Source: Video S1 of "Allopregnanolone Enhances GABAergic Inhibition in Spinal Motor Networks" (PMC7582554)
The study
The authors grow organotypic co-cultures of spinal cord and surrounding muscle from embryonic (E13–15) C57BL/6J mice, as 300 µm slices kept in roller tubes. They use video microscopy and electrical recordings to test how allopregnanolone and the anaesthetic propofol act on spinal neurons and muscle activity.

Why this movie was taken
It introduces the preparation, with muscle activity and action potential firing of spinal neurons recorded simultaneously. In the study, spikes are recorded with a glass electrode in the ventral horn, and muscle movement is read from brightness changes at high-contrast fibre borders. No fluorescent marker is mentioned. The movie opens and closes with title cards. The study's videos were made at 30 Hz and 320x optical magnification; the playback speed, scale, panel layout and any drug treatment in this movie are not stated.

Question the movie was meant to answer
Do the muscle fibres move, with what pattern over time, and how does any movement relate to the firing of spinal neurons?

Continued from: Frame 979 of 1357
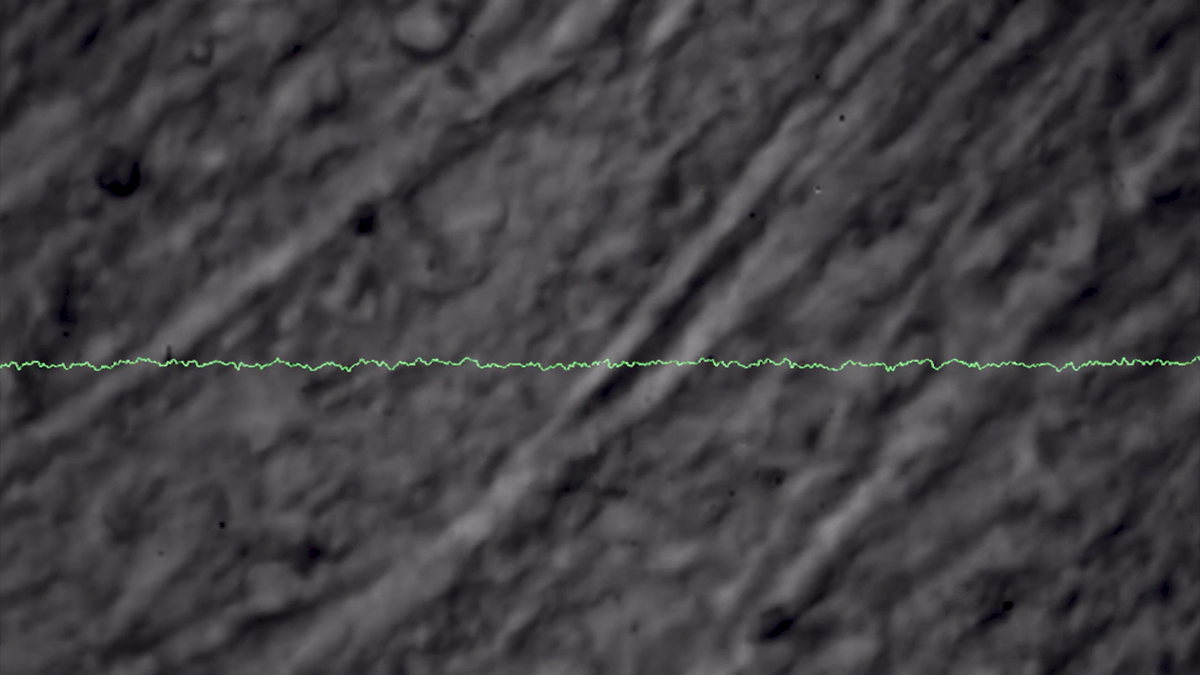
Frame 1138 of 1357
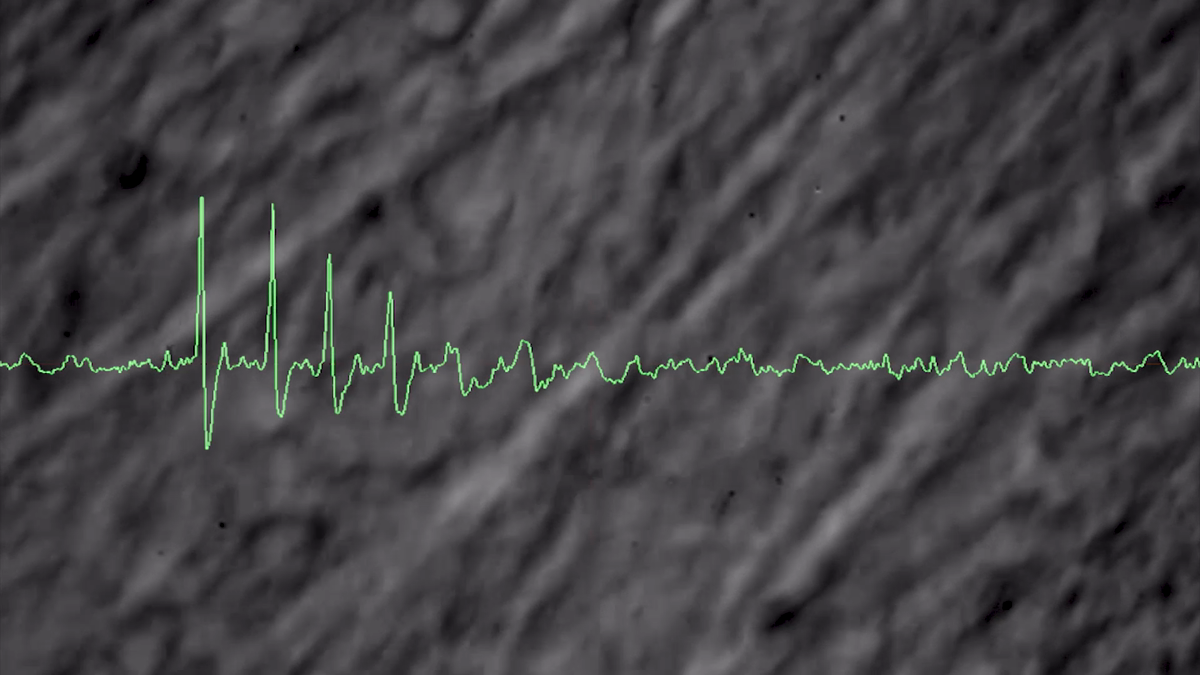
Ventral horn firing and muscle contraction pair five times, about 1.0 to 1.2 seconds apart if playback is real time, with bursts beginning near frames 1000, 1036, 1072, 1102 and 1138. Between them the trace falls silent apart from one late spike near 1081, and the fibres recoil to rest.

The order is consistent. Where a burst starts late in the trace, the tissue is still at rest; where it starts near the beginning, the dark bodies are often already moving. Within three frames, about 0.1 seconds, they are strongly displaced, and the central gap closes. No contraction begins before its spikes. The four contractions that finish here are nearly equal in size. At the last burst, four shrinking spikes trail into smaller deflections while the tissue is only partly shifted, so the fibres are caught early in shortening.

Most bursts open with a dense, shrinking run of spikes, then give a few larger, widely spaced ones. Sodium channels probably inactivate during the rapid run and recover as firing slows; small deflections may be failing spikes or distant neurons. In rat ventral spinal cultures, spontaneously spiking cells ignite such bursts through recurrent excitation (PMC7198714), and a similar process may set this rhythm.

Repeated pairing strengthens the case for spinal drive, but correlation without blocking acetylcholine receptors cannot prove cause.

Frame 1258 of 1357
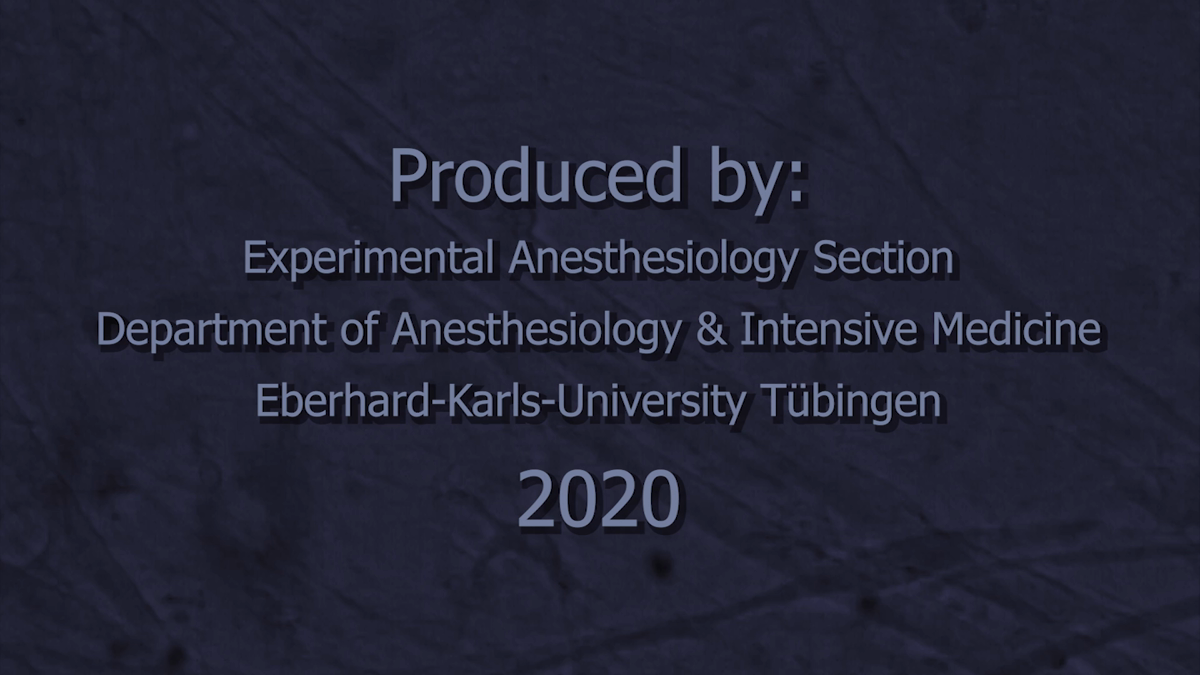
The spinal network fires three more bursts and the muscle follows each, after completing the contraction already under way. They begin near frames 1168, 1192 and 1213, only 0.7 to 0.8 seconds apart for the last two gaps if playback is real time. At each start the tissue is at or barely leaving rest; three frames later it is strongly displaced.

After the first of these bursts the tissue has recoiled most of the way when three large, separate spikes appear, and a smaller contraction, about two-fifths of full size, follows within three frames. A few spikes thus seem to give a partial contraction and a dense burst a full one, as expected if twitches sum. The last and longest train gives the largest shift, which fits the same rule, though it is one case. The tissue is also displaced over a flat trace near frame 1198, but this comes just after a burst and leads straight to rest, so it is relaxation outlasting the spikes rather than contraction without firing.

Spikes again shrink and regrow smoothly within a burst, as recovering sodium channels would produce, though different neurons could look similar. Both signals are quiet before the credits.

Overall, the fibres contract about once a second, each time just after ventral horn firing starts wherever the trace is shown. The cause remains unproven without blocking acetylcholine receptors.

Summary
In this co-culture, embryonic spinal cord and muscle form a reduced motor pathway. Motoneurons are known to drive such fibres through acetylcholine, which triggers calcium release and actin–myosin shortening; calcium reuptake and elastic matrix then restore length. The movie shows shortening and recoil but none of these molecular steps. Times assume 30 frames per second in real time. Until about frame 328 (11 s) the backdrop is a held image, so its stillness says nothing about the muscle. In the live view, to about frame 931 (31 s), the fibres and dark bodies make about 18 full contractions in one main direction, on average 1.1 s apart (0.8 to 1.6 s), some followed by a smaller one. Each rises in about 0.1 to 0.2 s and usually recoils over a few tenths of a second, with rest between most of them. After another held backdrop at frame 934, a ventral horn voltage trace joins the muscle view. From then until the fade to the credits (reached by frame 1258, 42 s) ten spike bursts appear, 0.7 to 1.2 s apart, and each is followed by a contraction. This fits intermittent spinal bursts driving the muscle.

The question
The movie answers this largely. The fibres clearly move, while fixed specks stay put. The pattern is a roughly regular beat near once per second, with intervals varying by about a fifth and fairly equal full contractions, plus smaller follow-ups and a few prolonged ones. Wherever the trace is shown, firing and movement are paired: the tissue is at rest or just starting to move when spikes begin, strongly displaced within three frames (0.1 s), and relaxing after they stop. No full contraction appears without a burst. Timing is resolved only to about 0.1 s, the sound could not be judged, and no blocker is shown. The association and its order are therefore strong, but cause is unproven.

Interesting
First, contraction strength may follow spike number. Three separate spikes near frame 1177 precede a shift about two-fifths of full size, and the longest train, near frame 1216, precedes the largest. I am fairly sure of the sizes and unsure of the rule, because few cases are shown and some spikes fall between the moments examined. Full-rate spike counts plotted against displacement would test it.

Second, spikes shrink within dense bursts, then regrow as firing slows. Sodium channels may inactivate and recover, or several neurons may contribute. I am fairly sure of the pattern and unsure of the mechanism; spike sorting or a paired intracellular recording would separate these.

Third, the tissue deforms in a similar graded way in full and partial contractions: movement is large around the central fibres and toward the ring-shaped cell, and declines toward the dark body across the fibres, which moves about two-fifths as far. The same fibres probably pull against the same anchorage each time, although the movement alone does not show which fibres are active. I am confident of the gradient. Calcium imaging of single fibres would identify the active ones, and blocking acetylcholine receptors, for example with d-tubocurarine, would test whether spinal drive is required.

